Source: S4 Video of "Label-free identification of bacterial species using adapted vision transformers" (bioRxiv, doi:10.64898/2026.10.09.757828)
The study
The authors film bacteria in narrow microfluidic traps ("mother machine" type chip, with medium flowing past) by phase contrast, and train deep-learning models to name the species from the time-lapse. They also test how the models cope when fine spatial detail is removed from the images.

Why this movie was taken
It shows one trap with a clinical isolate of Escherichia coli (EL4668) from the Clear medium dataset, precultured in Mueller–Hinton medium and imaged at 30 °C with a 100× oil objective. No stain or fluorescent label is used; grey levels are phase-contrast intensity. The 15 columns show the same recording side by side: the unfiltered original at numerical aperture (NA) 1.45 on the left, then copies filtered by computer in the Fourier domain to approximate NA 1.40, then 1.30 down to 0.10 in steps of 0.10. They are not separate acquisitions. One frame every 2 min, 60 frames, with the clock at top right running from 0 to 118 min. No scale bar is visible.

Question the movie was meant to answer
What can be seen of the cells in the trap over time, and how does this compare across the simulated apertures?

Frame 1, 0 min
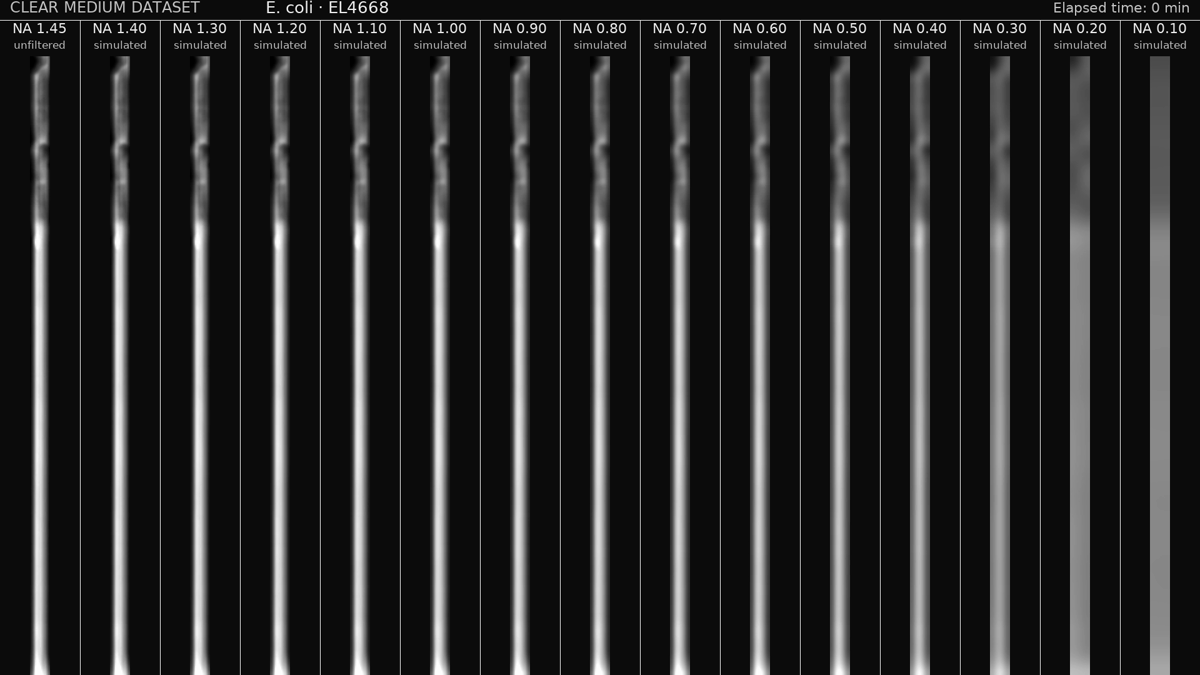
A short file of *E. coli* occupies one end of the trap, roughly the top quarter, and the rest of the channel holds only medium. The cells appear dark because their protein- and nucleic-acid-rich cytoplasm retards light more than medium does. A kinked, notched junction partway along the file probably marks where two cells meet, with a fainter possible boundary beyond it, so I would guess two or three rods; one frame cannot separate a finished septum from cells simply touching.

In such traps, nutrients reach the cells from the flowing medium. Each rod inserts new wall along its sides, copies and segregates its chromosome, then builds an FtsZ-guided septum at midcell. Because the channel keeps rods in line, growth lengthens the file and pushes cells toward the free space, probably here toward the flared far end. In rich medium at 30 °C, *E. coli* typically doubles within tens of minutes, so two hours could span several generations.

The filtered copies ask which of these traits survive lost detail. The junction remains readable to about NA 0.50–0.40, is a smear at 0.30, and is essentially gone by 0.20–0.10, where only the extent of the cell-filled region persists. Growth itself cannot be judged yet.

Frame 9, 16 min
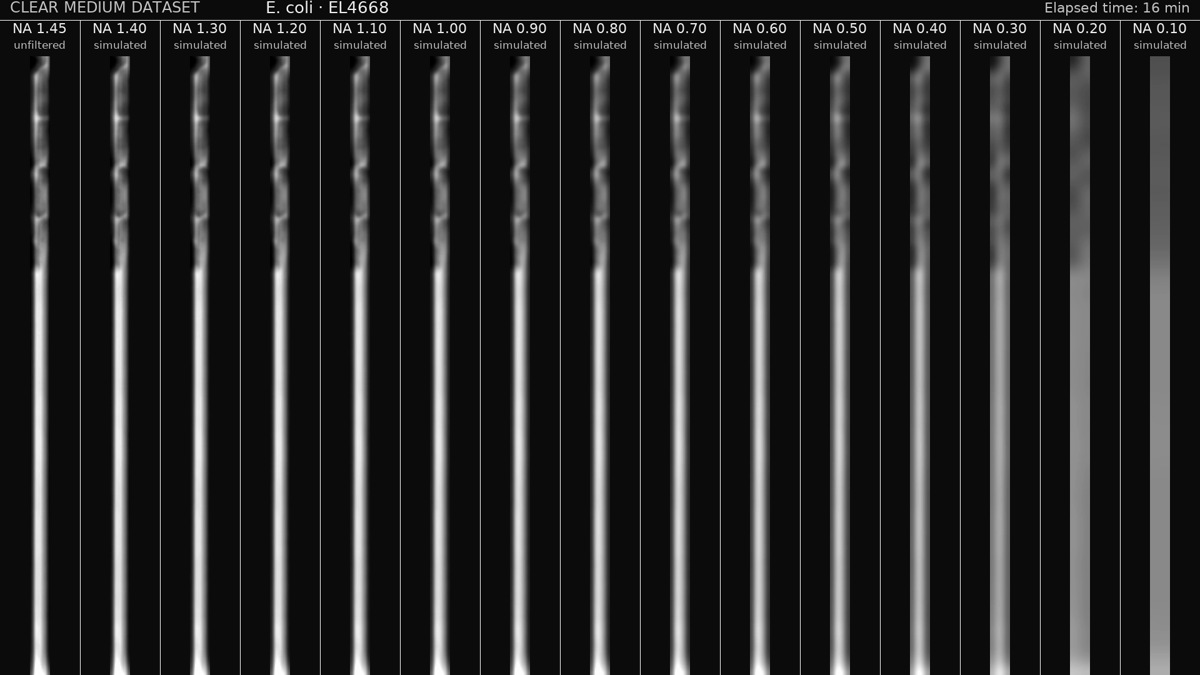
The rods are growing and dividing, so the file now extends further toward the flared end, as guessed earlier. It has lengthened by about a quarter in 16 min, which at a steady rate means doubling in roughly 45–50 min. Boundaries farther from the anchored end moved farther, as expected if every cell inserts side wall and pushes its neighbours along.

Two divisions are advancing. The faint boundary in the outer part of the file has sharpened into a distinct, slightly notched line. A new crossline near the middle of the innermost cell was barely visible at first and became crisp by about 14 min. Its midcell position fits an FtsZ-guided septum, the brighter line probably marking constriction and loss of dense cytoplasm there. My opening count is best revised to two cells, the outer already dividing; there are now four compartments, though phase contrast cannot prove the daughters have separated.

The new septum is a soft patch by NA 0.40 and is lost below about 0.30, whereas file growth is still readable at 0.10.

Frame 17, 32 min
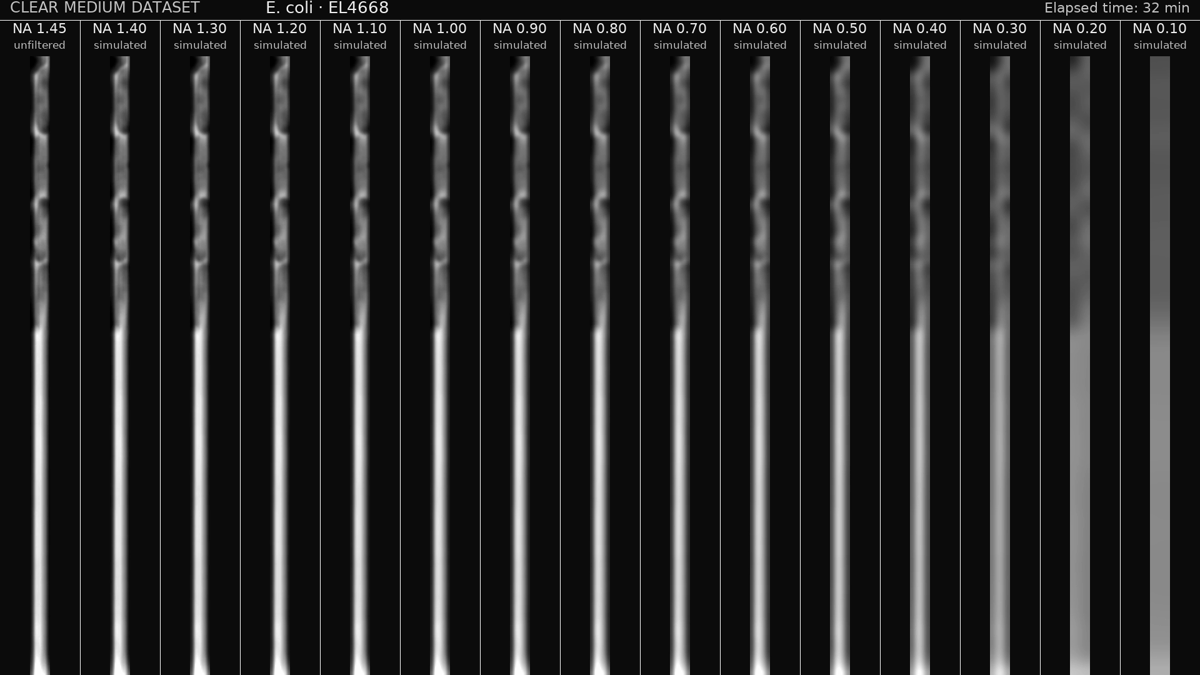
The four compartments have spent this interval elongating and, it seems, finishing the two divisions begun earlier. Each grew by roughly a quarter to a third, lengthening the file by about 28%, which corresponds to a doubling time near 45 min, so growth is steady and nutrients appear to reach even the innermost cell.

The two younger junctions are remodelling at different rates. The outer one already had a rounded, notched pole by 12 min and keeps that form through 32 min. The inner one stayed a straight crossline until 20 min, was notched from 22 min, and turned abruptly oblique at 32 min. Probably amidases split the shared septal wall, letting turgor round the new poles, after which the daughters slip slightly against each other. Pole rounding at the inner junction thus began some 8 min after its septum became crisp, and slippage some 16–18 min after. No new midcell septum is clear. A bright patch in the third cell stays at one place in the trap while the cells move past, so it is a feature of the trap rather than a nucleoid.

The remodelled inner junction leaves an oblique trace even at NA 0.30, but at 0.10 only file growth survives.

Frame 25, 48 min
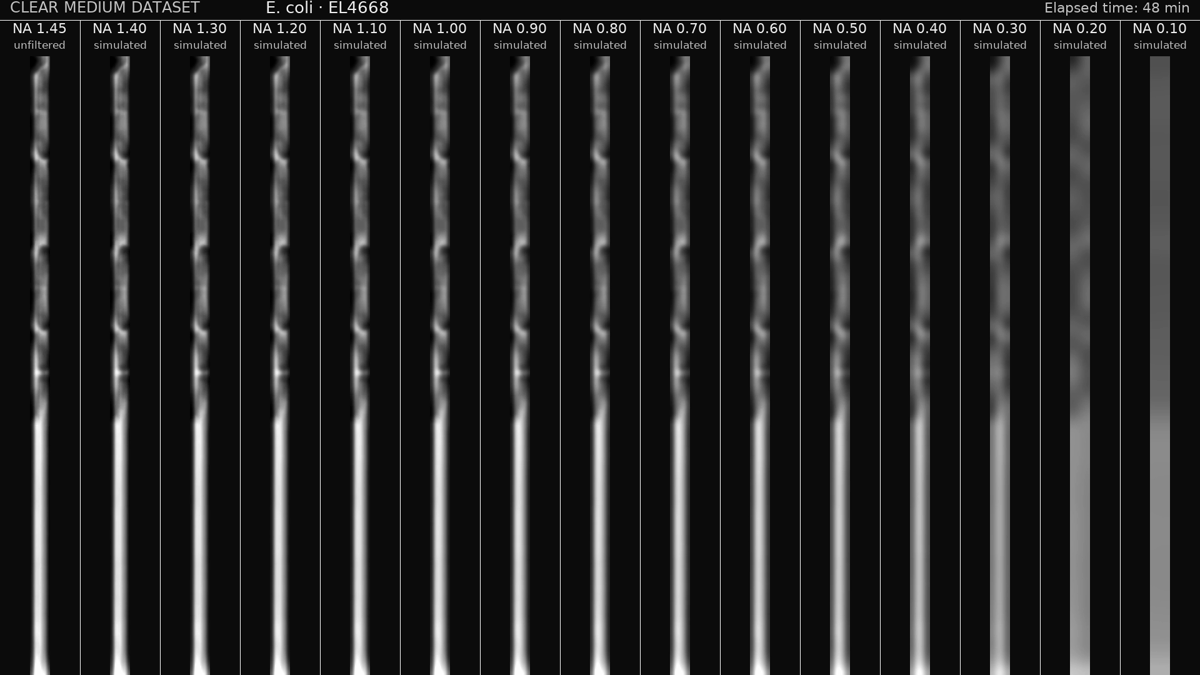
All four cells kept elongating and entered the next round of division. Each lengthened by about a third, carrying the file from under half to nearly 60% of the trap. That gives a doubling time near 38 min, faster than before, with no sign that the innermost cell is starved.

The outermost cell leads: a crossline was faint at midcell by 40–42 min, clear by 46 and bright by 48, consistent with an FtsZ-guided septum constricting. It arises at least 40 min, or about one doubling time, after the previous septum in this lineage, which was already faintly visible at the start, so growth and division look roughly matched. Fainter midcell lines in the innermost and third cells probably mark septa starting slightly later.

The junction between the third and outermost cells kept its notched form until 34 min and was strongly oblique at 36, just as the outermost cell swung across to the opposite side of the channel. Those daughters were therefore probably separated by then, though their slip may date the swing rather than the splitting of the wall.

The bright septum fades below about NA 0.40; older oblique junctions persist at 0.30.

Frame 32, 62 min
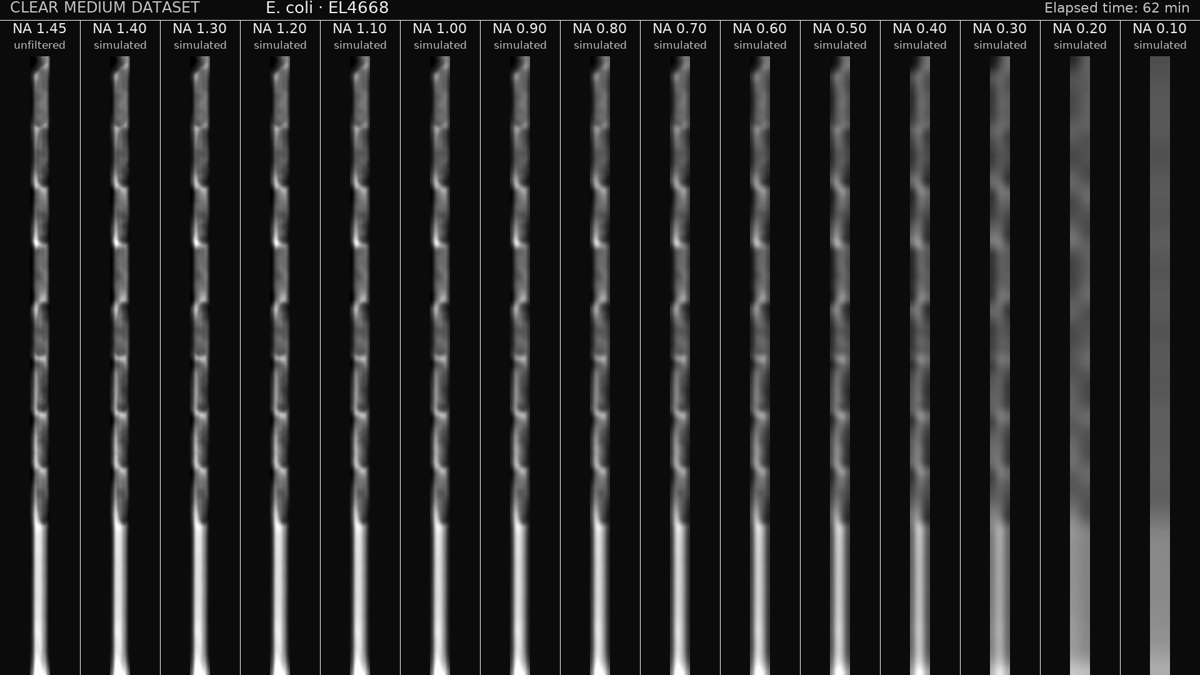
All four cells have now laid down septa at midcell, taking the file from four older compartments to eight. Growth continued throughout: the file lengthened by about 31% and fills roughly three quarters of the trap, a doubling time near 36 min, slightly quicker than in the last interval.

The divisions are staggered. The outermost cell's bright straight septum was oblique by 50 min, when that cell also swung across the channel, so its daughters probably split and slid past each other within minutes, faster than the 16–18 min of the earlier inner division. The second and third cells' midcell lines were faint at 50 min and clear by 54–56. The second's was stepped by 58 min, while the third's is still a straight crossline at 62, so sister lineages are only loosely synchronised. The innermost septum, visible since 46–48 min, was bright and straight at 52–56 and has been notched since 58, as if its new poles are rounding without the daughters slipping.

At NA 0.40 most new junctions remain as smears; at 0.30 the fainter ones are nearly lost, and at 0.10 only file length reports growth.

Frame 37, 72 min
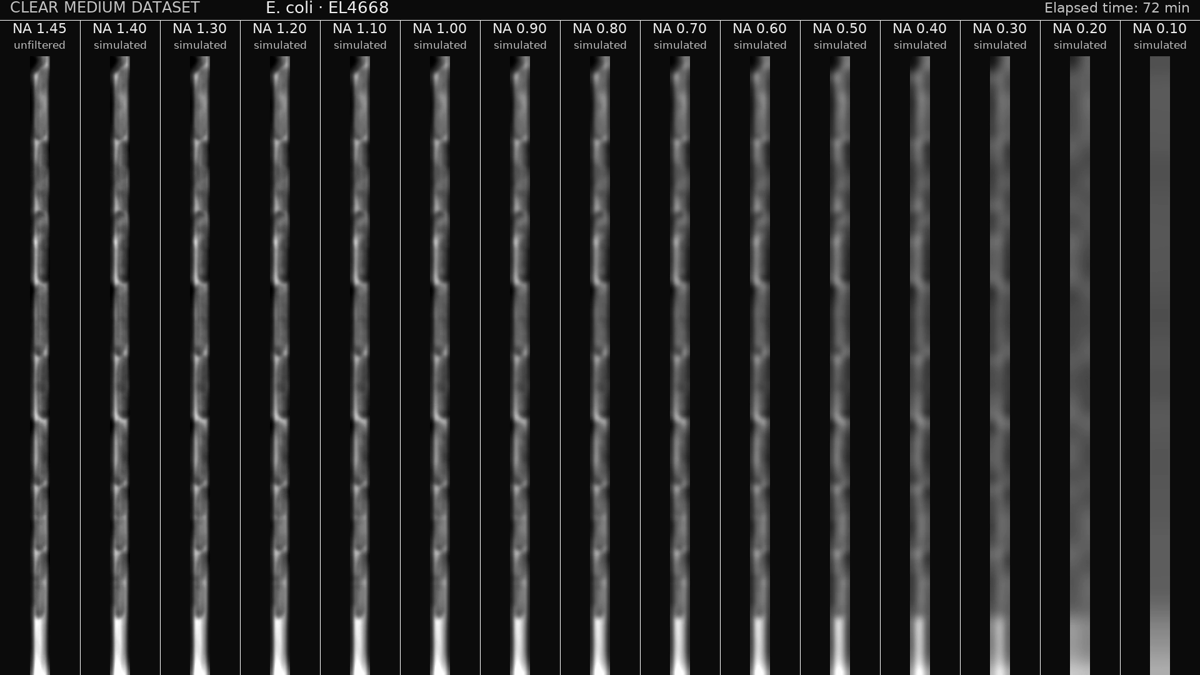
Growth has now pushed the eight-compartment file to about nine-tenths of the trap, while the cells finish the last round of division. The file lengthened by about 21% in 10 min, a doubling time near 36 min. Most compartments grew by a similar fraction, so the inner cells still seem well supplied.

The third cell's septum stayed straight until 66 min and turned oblique by 68, probably as its daughters slipped apart. The innermost junction keeps the notched form it has had since 58 min, so its daughters may be separated yet still aligned.

Between 64 and 66 min several junctions along the file changed form together: the boundary between the two original inner lineages turned from oblique to diffuse, and the two outermost cells leaned to the other side of the channel before straightening by 72. Cells that are free of one another probably lean or roll as a group when the file is pushed, so a junction's slant reports cell position as well as division. At 72 min each of the two outermost cells has a faint midcell mark, possibly an early septum about 30 min after their mother's, but one frame cannot exclude texture from realignment.

These marks need fine detail: at NA 0.40 only older junctions remain, at 0.30 mainly oblique ones, and at 0.10 just file length.

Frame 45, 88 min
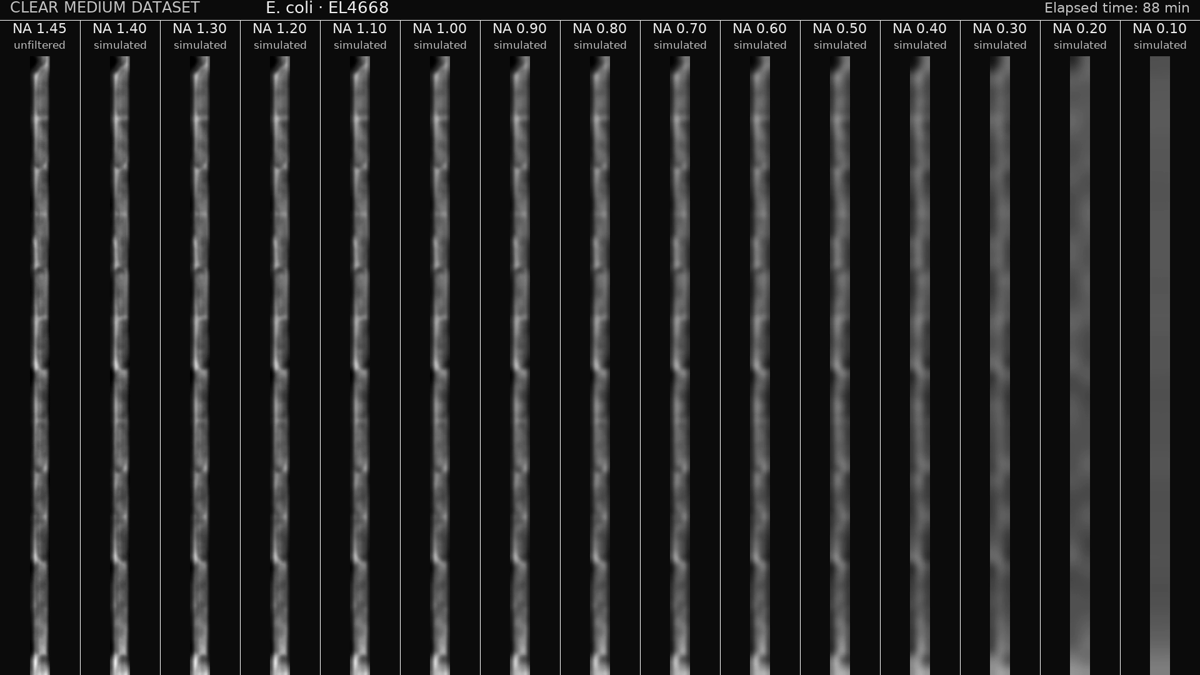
The growing file has now filled the trap and is pushing its outermost cells past the flared end, probably into the flow that carries them away. It reached that end by about 76–78 min. Junctions still in view spread apart by about 40% in 16 min, a doubling time near 33 min, so crowding has not slowed growth.

The next round of division is under way. The seventh cell leads: its faint midcell mark at 72 min became a crisp crossline by 76–78 and curved by 80, confirming an early septum and suggesting quick daughter separation before expulsion. Farther in there is no gradient from the exit. The third cell's septum appeared around 80 min and the innermost cell's by 82–84, both before the fainter marks in the second, fourth and fifth cells, which showed from about 86–88 and are probably younger septa. The sixth, nearest the exit, shows none clearly, so cell-to-cell variation, rather than distance from the medium, seems to set the timing.

At NA 0.30 mainly old oblique junctions persist. At 0.10 even growth is now unreadable, because a full trap has no advancing edge.

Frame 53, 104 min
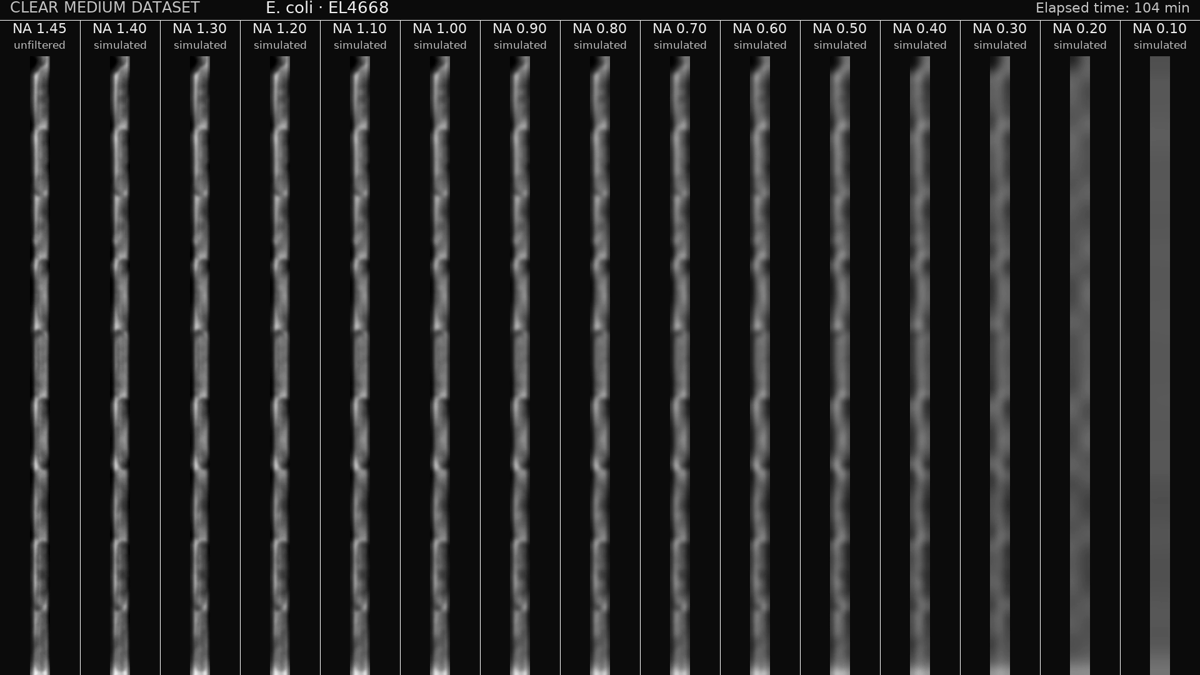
The full trap now works as a conveyor: the inner cells keep growing and dividing while their relatives are pushed out. The junction between the third and fourth cells moved about a third farther from the anchored end in 16 min, a doubling time near 38 min, so growth has eased slightly from its 33 min peak and is back near the rate seen before the trap filled.

The five inner cells have completed the septa seen at 88 min. The third cell's septum was stepped by 90 min, the innermost cell's by 94 and the second's by 98, while the fourth's stayed straight until 98 and was offset by 100, suggesting daughter separation follows roughly the order in which the septa appeared. The fifth's was crisp by 94 but has now reached the exit, and the sixth cell has left, so its division cannot be followed.

The daughters are fairly uniform in length, as midcell division predicts, and show no clear new septa, so they are probably between constrictions.

At NA 0.30 curved junctions survive only as ripples; at 0.10 this turnover is invisible.

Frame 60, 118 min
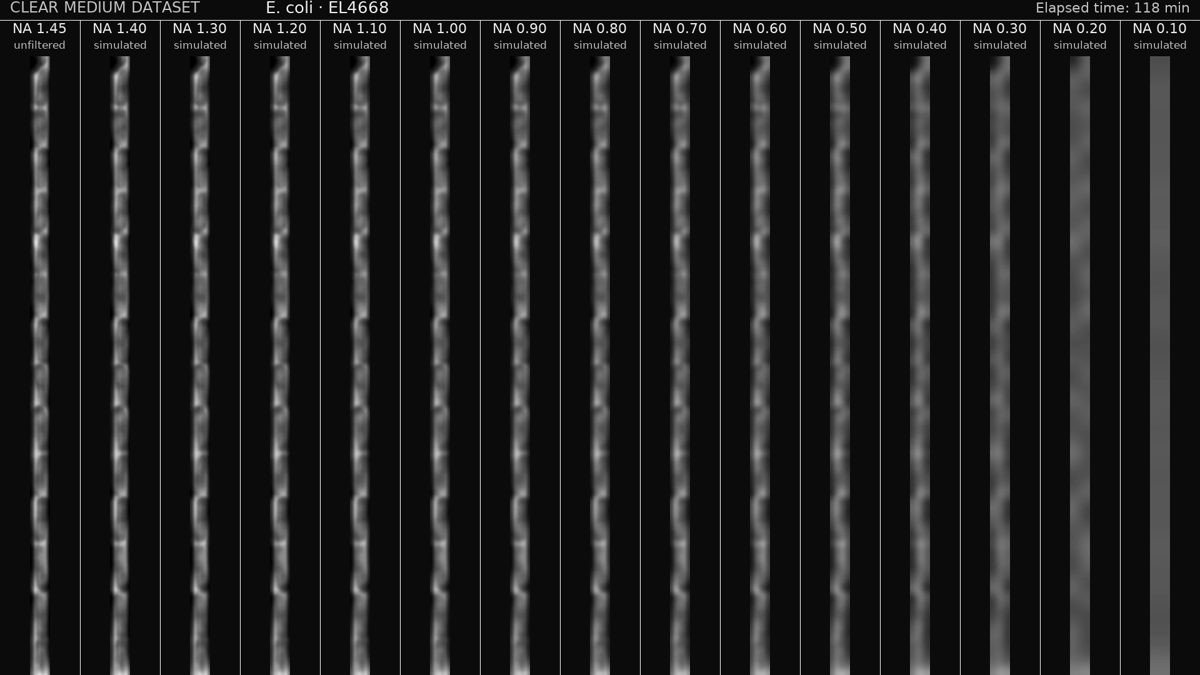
The cells have entered another round of division almost together, in line with their being between constrictions at 104 min. Each of the six innermost cells now has a midcell septum, as FtsZ placement predicts, turning six compartments into twelve. All six grew by about 30% in 14 min, a doubling time near 37 min, so wall insertion remains similar from the anchored end to the exit while outer relatives are carried out.

Counting from the anchored end, the fourth cell leads: its septum was clear by 110–112 min and offset by 116, suggesting its daughters may be separating. The innermost and second cells' lines were visible by 112 and bright by 114–116. The fifth and sixth cells' lines were faint at 112 and brightened by 116–118, probably as constriction deepened, and the third's came last, at about 116. As in the previous round, order does not follow position. These septa come only about 23–30 min after those of the mothers, sooner than one doubling time, so the cells are dividing at a shorter length than last time.

The youngest straight septa fade around NA 0.50–0.40. At 0.30 only vague ripples remain, and at 0.10 this nearly synchronous round is invisible.

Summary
A file of *E. coli*, fed by medium flowing past, elongates by inserting wall along each rod and divides by midcell septa, presumably FtsZ-guided. At 0 min I read two cells, the outer one already dividing, in about the top quarter of the trap. Four compartments were visible by about 14–16 min. Septa appearing in all four cells between about 40 and 50 min gave eight compartments at 62 min.

The file lengthened nearly 2.9-fold by then. The doubling time was near 45 min over the first half hour, then about 36–38 min, briefly near 33 min at 72–88 min, and 37–38 min afterwards. The file reached the flared end by about 76–78 min, after which growth of inner cells pushed outer relatives out. Another round of septa appeared from about 72 min in an outer cell and at 80–88 min in the inner five. In the last round, at about 109–116 min, the six innermost cells became twelve compartments.

Many junctions began as straight crosslines and later turned notched, oblique or stepped, probably as daughters separated, rounded their poles and slipped. Growth never visibly stalled, and no cell lysed in view.

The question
The movie answers its descriptive question clearly for this trap. Cell outlines, septa and staggered divisions are readable from NA 1.45 to roughly 0.60. The youngest septa fade around 0.50–0.40 (118 min). Older oblique junctions persist as traces at 0.30 (32, 62 min). At 0.20 only vague shading remains. At 0.10 the advancing file is the only growth signal (0, 32, 62 min), and it vanishes once the trap is full (88, 118 min). Division timing is therefore lost before growth.

The answer is only partial for the wider study. One strain in one trap cannot show which traits identify the species, and computed filtering is not a real low-NA objective.

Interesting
1. Cells divide sooner and shorter in the last round. Mean compartment length falls by about a quarter from 62 to 118 min, but more than half of that is cell-cycle stage. Compared when the septum appears, length was similar in the second and third rounds and about 10–15% less in the last. The time between successive septa fell from about 31–39 min to 23–30 min while the doubling time stayed near 37 min. Division may be outpacing elongation as cells adjust from preculture, or this may be one round's correction of slightly long cells. I am moderately confident of the shortening, not of its cause. Test: track birth and division lengths over many traps and longer runs, varying preculture.

2. The delay from a first visible septum to an oblique or stepped junction ranges from about 7 min to some 25 min, and one junction formed at about 46 min was notched from 58 min but never clearly slanted. Septal wall splitting may vary between sisters, but slant also changed when cells swung across the channel (36, 50, 66 min), so it is a poor clock for separation. Confidence is low to moderate. Test: combine FtsZ and membrane labels with photobleaching of cytoplasmic GFP, and compare amidase mutants.

3. Cells at the closed end grow about as fast as those near the exit, and relatives still divide within minutes of each other after several rounds, in an order that does not follow position. Nutrients probably are not limiting, and inherited cycle timing decays slowly. I am fairly confident of the even growth, less so of the inheritance. Test: vary trap length or nutrient level, and correlate sister and cousin cycle times.

